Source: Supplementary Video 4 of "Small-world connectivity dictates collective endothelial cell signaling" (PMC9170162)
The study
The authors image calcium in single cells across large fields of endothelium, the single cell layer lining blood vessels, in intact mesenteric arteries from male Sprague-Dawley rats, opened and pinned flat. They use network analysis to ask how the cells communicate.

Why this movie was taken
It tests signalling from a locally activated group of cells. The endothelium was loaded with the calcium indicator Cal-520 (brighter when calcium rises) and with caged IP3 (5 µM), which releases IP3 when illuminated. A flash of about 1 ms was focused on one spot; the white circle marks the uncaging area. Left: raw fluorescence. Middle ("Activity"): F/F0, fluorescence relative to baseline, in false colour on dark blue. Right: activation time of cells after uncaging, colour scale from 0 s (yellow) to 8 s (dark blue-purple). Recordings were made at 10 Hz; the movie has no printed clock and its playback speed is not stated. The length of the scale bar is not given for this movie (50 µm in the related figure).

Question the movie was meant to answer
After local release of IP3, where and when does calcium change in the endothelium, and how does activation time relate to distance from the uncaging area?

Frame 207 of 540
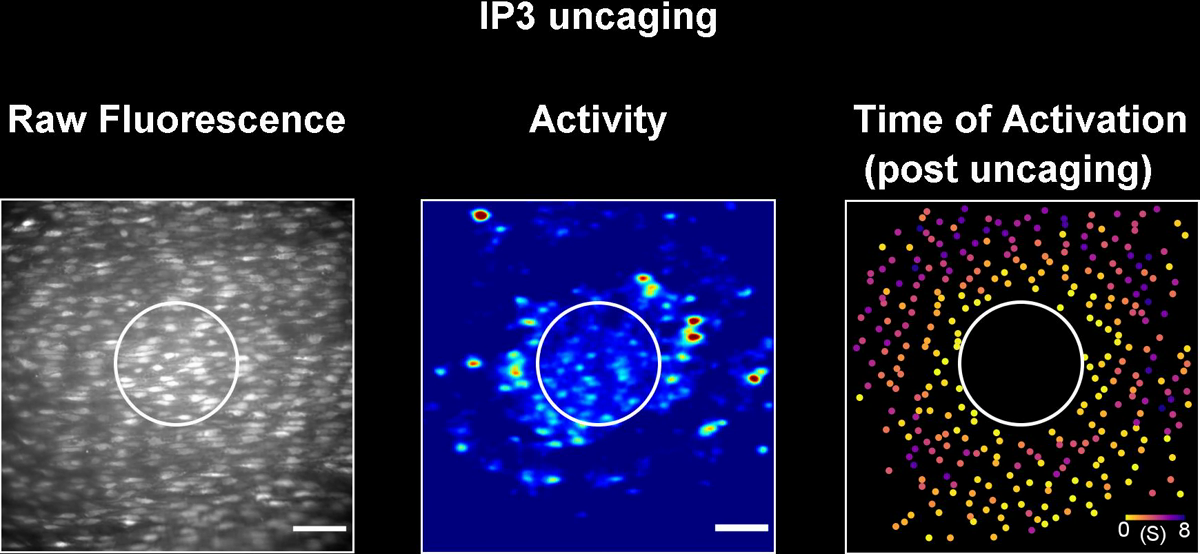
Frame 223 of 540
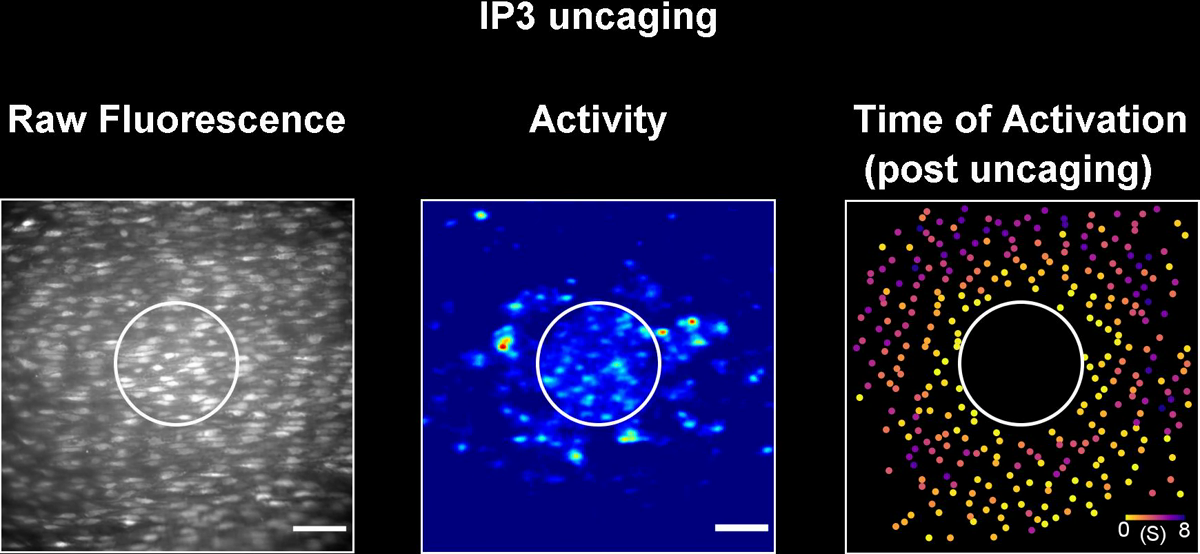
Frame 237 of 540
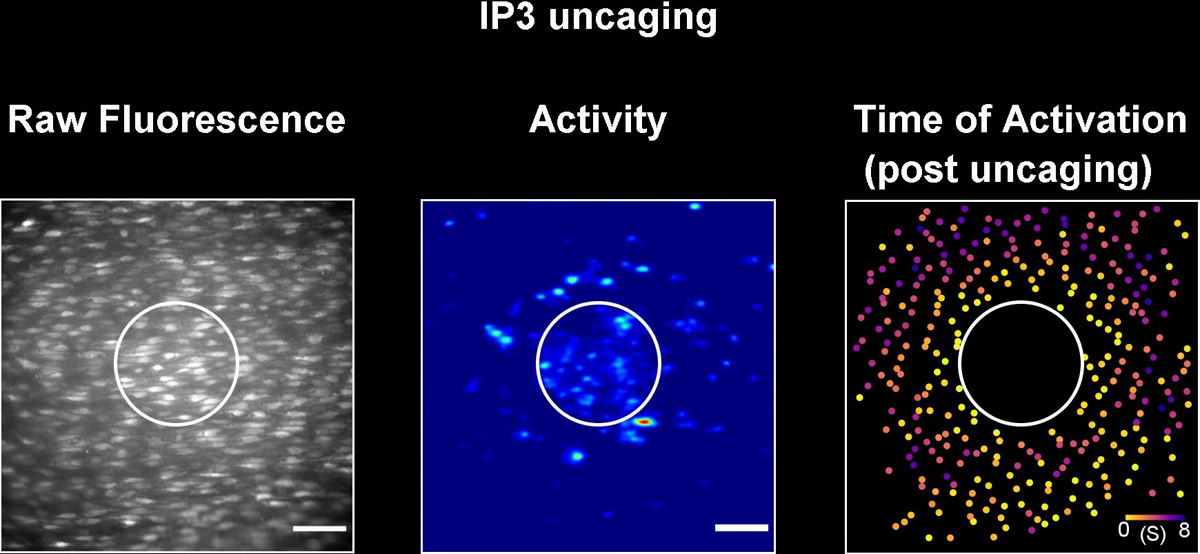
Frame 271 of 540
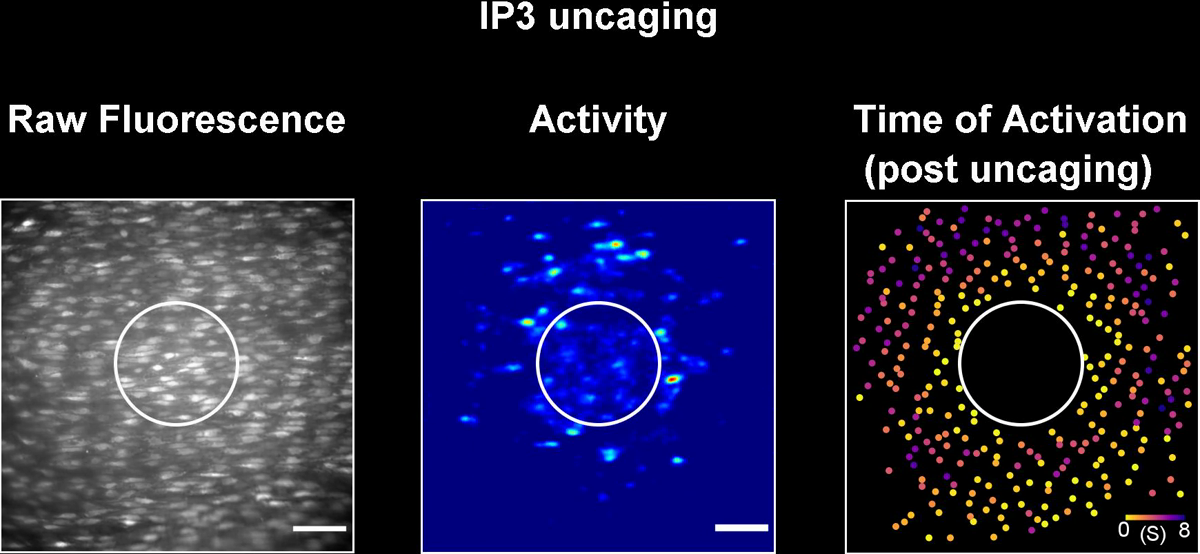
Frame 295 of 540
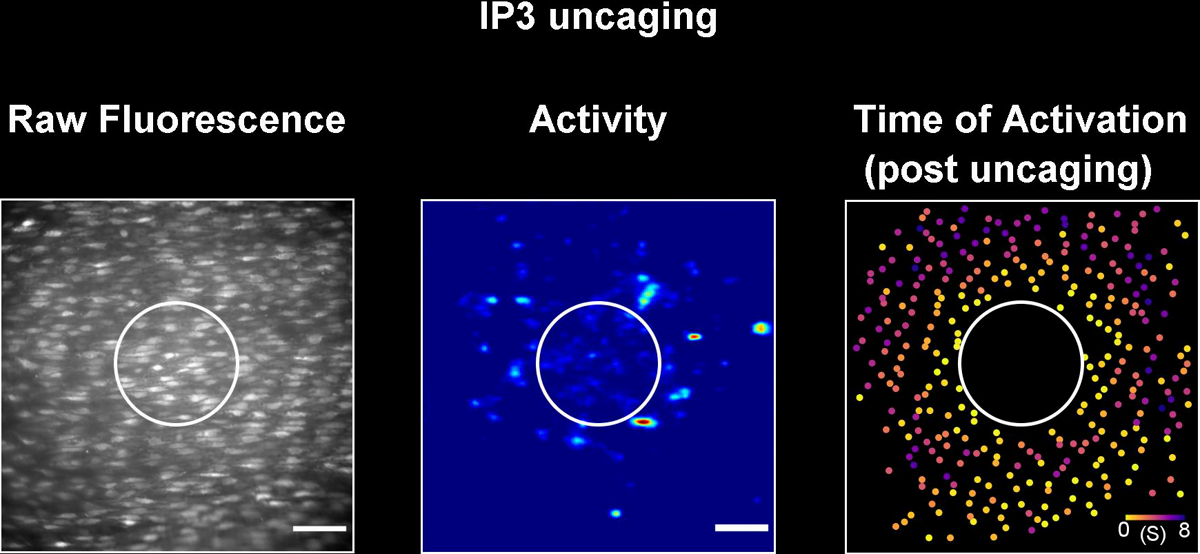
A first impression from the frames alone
The same small group fires in the same inward order in three successive cycles; in a fourth cycle the rim cell fires without its usual leader. Seen: the leading cell is strong at 197, 288-295 and 394. After each, neighbours and then the rim cell become active (207-223; 303-334; 409-425). Near 499 the rim cell fires strongly although the leader's position is flat at 485 and 499. The rim cell also fired at 165-173, before the leader's first repeat. A stereotyped sequence pointing toward the stimulated area is not a wave from the flash. Inference: either a local pacemaker drives a fixed path that later fails at its origin, or the cells are independent oscillators with stable phase differences. The leaderless fourth cycle favours a clock in the follower, perhaps entrained by the leader earlier.

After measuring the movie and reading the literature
An apparent inward calcium sequence lacks fixed order
After one flash of a calcium-releasing messenger, some cells of an artery lining keep pulsing, mostly at lengthening intervals, and a sequence that seemed to run inward from one leading cell is not in a fixed order when every frame is measured; whether the cells are truly independent is untested.

A flash of IP3 sends calcium outward across an artery's lining, and some cells then fire again. The first reader saw one cell lead its neighbours and a rim cell inward in three cycles, then the rim cell fire alone.

What cannot be tested comes first. No cell was silenced or stimulated alone and nothing was blocked, so cause is open. My own test of independence did not settle it: close cells are slightly more synchronous than shuffled cells at matched distances from the centre (p 0.065 by mean, 0.16 by median, 53 pairs).

The events are largely real. The leader repeats at frames 202, 291 and 390; the rim cell follows in 3 of 3 cases, by 16, 35 and 13 frames, and fires again at 503 while the leader's raw signal is flat.

The fixed inward path is not supported. The leader's nearest neighbour fires before it in one cycle and after it in two. Cells between leader and rim peak after the rim cell in both later cycles, though by only one or two frames in the first of these. Order agrees poorly across three cycles (W 0.18, p 0.79). In the reader's favour, raw upstrokes in the second cycle run roughly inward, and only 1 of 19 distant cells follows the leader likewise. Yet shifting the rim cell's train at random reproduces the three followings in 14% of trials, and inner neighbours fire later in only 81 of 203 matches elsewhere. The same timing finds the outward first wave.

The firing instead resembles individual slowing rhythms. In 66 of 78 repeating cells the last interval exceeds the first, and 110 of 138 successive intervals lengthen; 85 of 105 do so after removing jumps that could be missed beats. First intervals rise with distance up to two radii, not beyond. The rim cell's own rhythm predicts its last events no better than the leader does, with errors of 12 and 16 frames, and its extra event near 270 is weak in raw fluorescence. I therefore put separate oscillators without a consistent leader at about 60% and weak, variable coupling at 32%. That slowing reflects falling IP3 is inference.

The Activity panel tracks recent rises rather than level, so cells still high in calcium look dark and sequences look sharper.

Fig. 7 and the movie legend treat first activation only. The same laboratory had already described asynchronous oscillation after the first wave under acetylcholine, with small groups whose apparent direction reverses, and had asked whether this was coincidence (PMC4836367). What is left is a modest detail: lengthening repeats after one local flash, in one preparation. The other three movies have no such flash and cannot test it.

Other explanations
(1) Weakly coupled oscillators with brief, variable linkage, about 32%. For: the near-pair excess (p 0.065-0.16); R and R2 stay within 12 frames over 6 of 6 events (172/184, 218/218, 271/280, 326/336, 403/412, 502/499); L followed by R 3 of 3. Against: lag SD near 29 and far 33 frames; blur between close cells could inflate synchrony.

(2) Local pacemaker L driving a fixed inward path that later fails, about 6%. For: 3 of 3 followings, and raw upstrokes in cycle 2 roughly inward. Against: L2 before L in cycle 1, M/M2 after R, lags 13-35 frames, R at 503 without L. Across the field the inner neighbour is later in only 81 of 203 matched lags (40%).

(3) Display or motion artefact, about 2%. Against: the main events are in raw fluorescence and no shift was measured. The rise-only display does make a sampled sequence look crisper.

Positive control: the same event timing recovers the outward first wave (rho 0.80) and an outward-ordered second event (rho 0.77, 86 cells).

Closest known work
Nearest: PMC4836367 (opened, passages read), Wilson et al. 2016, endothelium of intact pressurized arteries. After the first ACh wave, cells decouple into asynchronous oscillations that do not entrain; small groups seem linked by oscillatory waves whose direction is not fixed and can reverse rapidly. It explicitly raises coincidence of independent cells as the alternative, and uses local IP3 photolysis to show transmission of the initial rise. Same: asynchronous repeats, unreliable direction in small groups, and the same question. Differs: that description is under ACh. Left as new: only the repeat firing after one local flash and its lengthening intervals in one preparation.

PMC6409003 (opened by keyword): oscillations in cultured corneal endothelial cells during a wound wave; different tissue and trigger. PMC9328419 (opened by keyword): same uncaging method; no repeat-cycle order in passages returned. PMC12243451 (opened by keyword): IP3 photolysis in arteries; no relevant oscillation passages returned. PMC5345132 (opened by keyword): counts oscillatory cells under ACh. PMC5317010, PMC6312409, PMC2928752: abstracts only, periodic waves in other tissues.

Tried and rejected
Missed leader release near frame 490: absent at full rate. Motion or repeated frames: none found. Fixed order: W 0.18, p 0.79 (three cycles, so low power). General inward spread: 81 of 203. Proof of independence: not achieved; the radius-matched shuffle leans towards weak near synchrony (p 0.065-0.16). R's own clock as a precise forecaster: not achieved (errors up to 16 frames). Lengthening as missed beats alone: not favoured, 85 of 105 after removing large ratios. Period rising with distance across the whole field: narrowed to within 2 radii. Small raw steps near frames 60-90 and 458-466 were ignored as probable codec steps (inference, not tested).

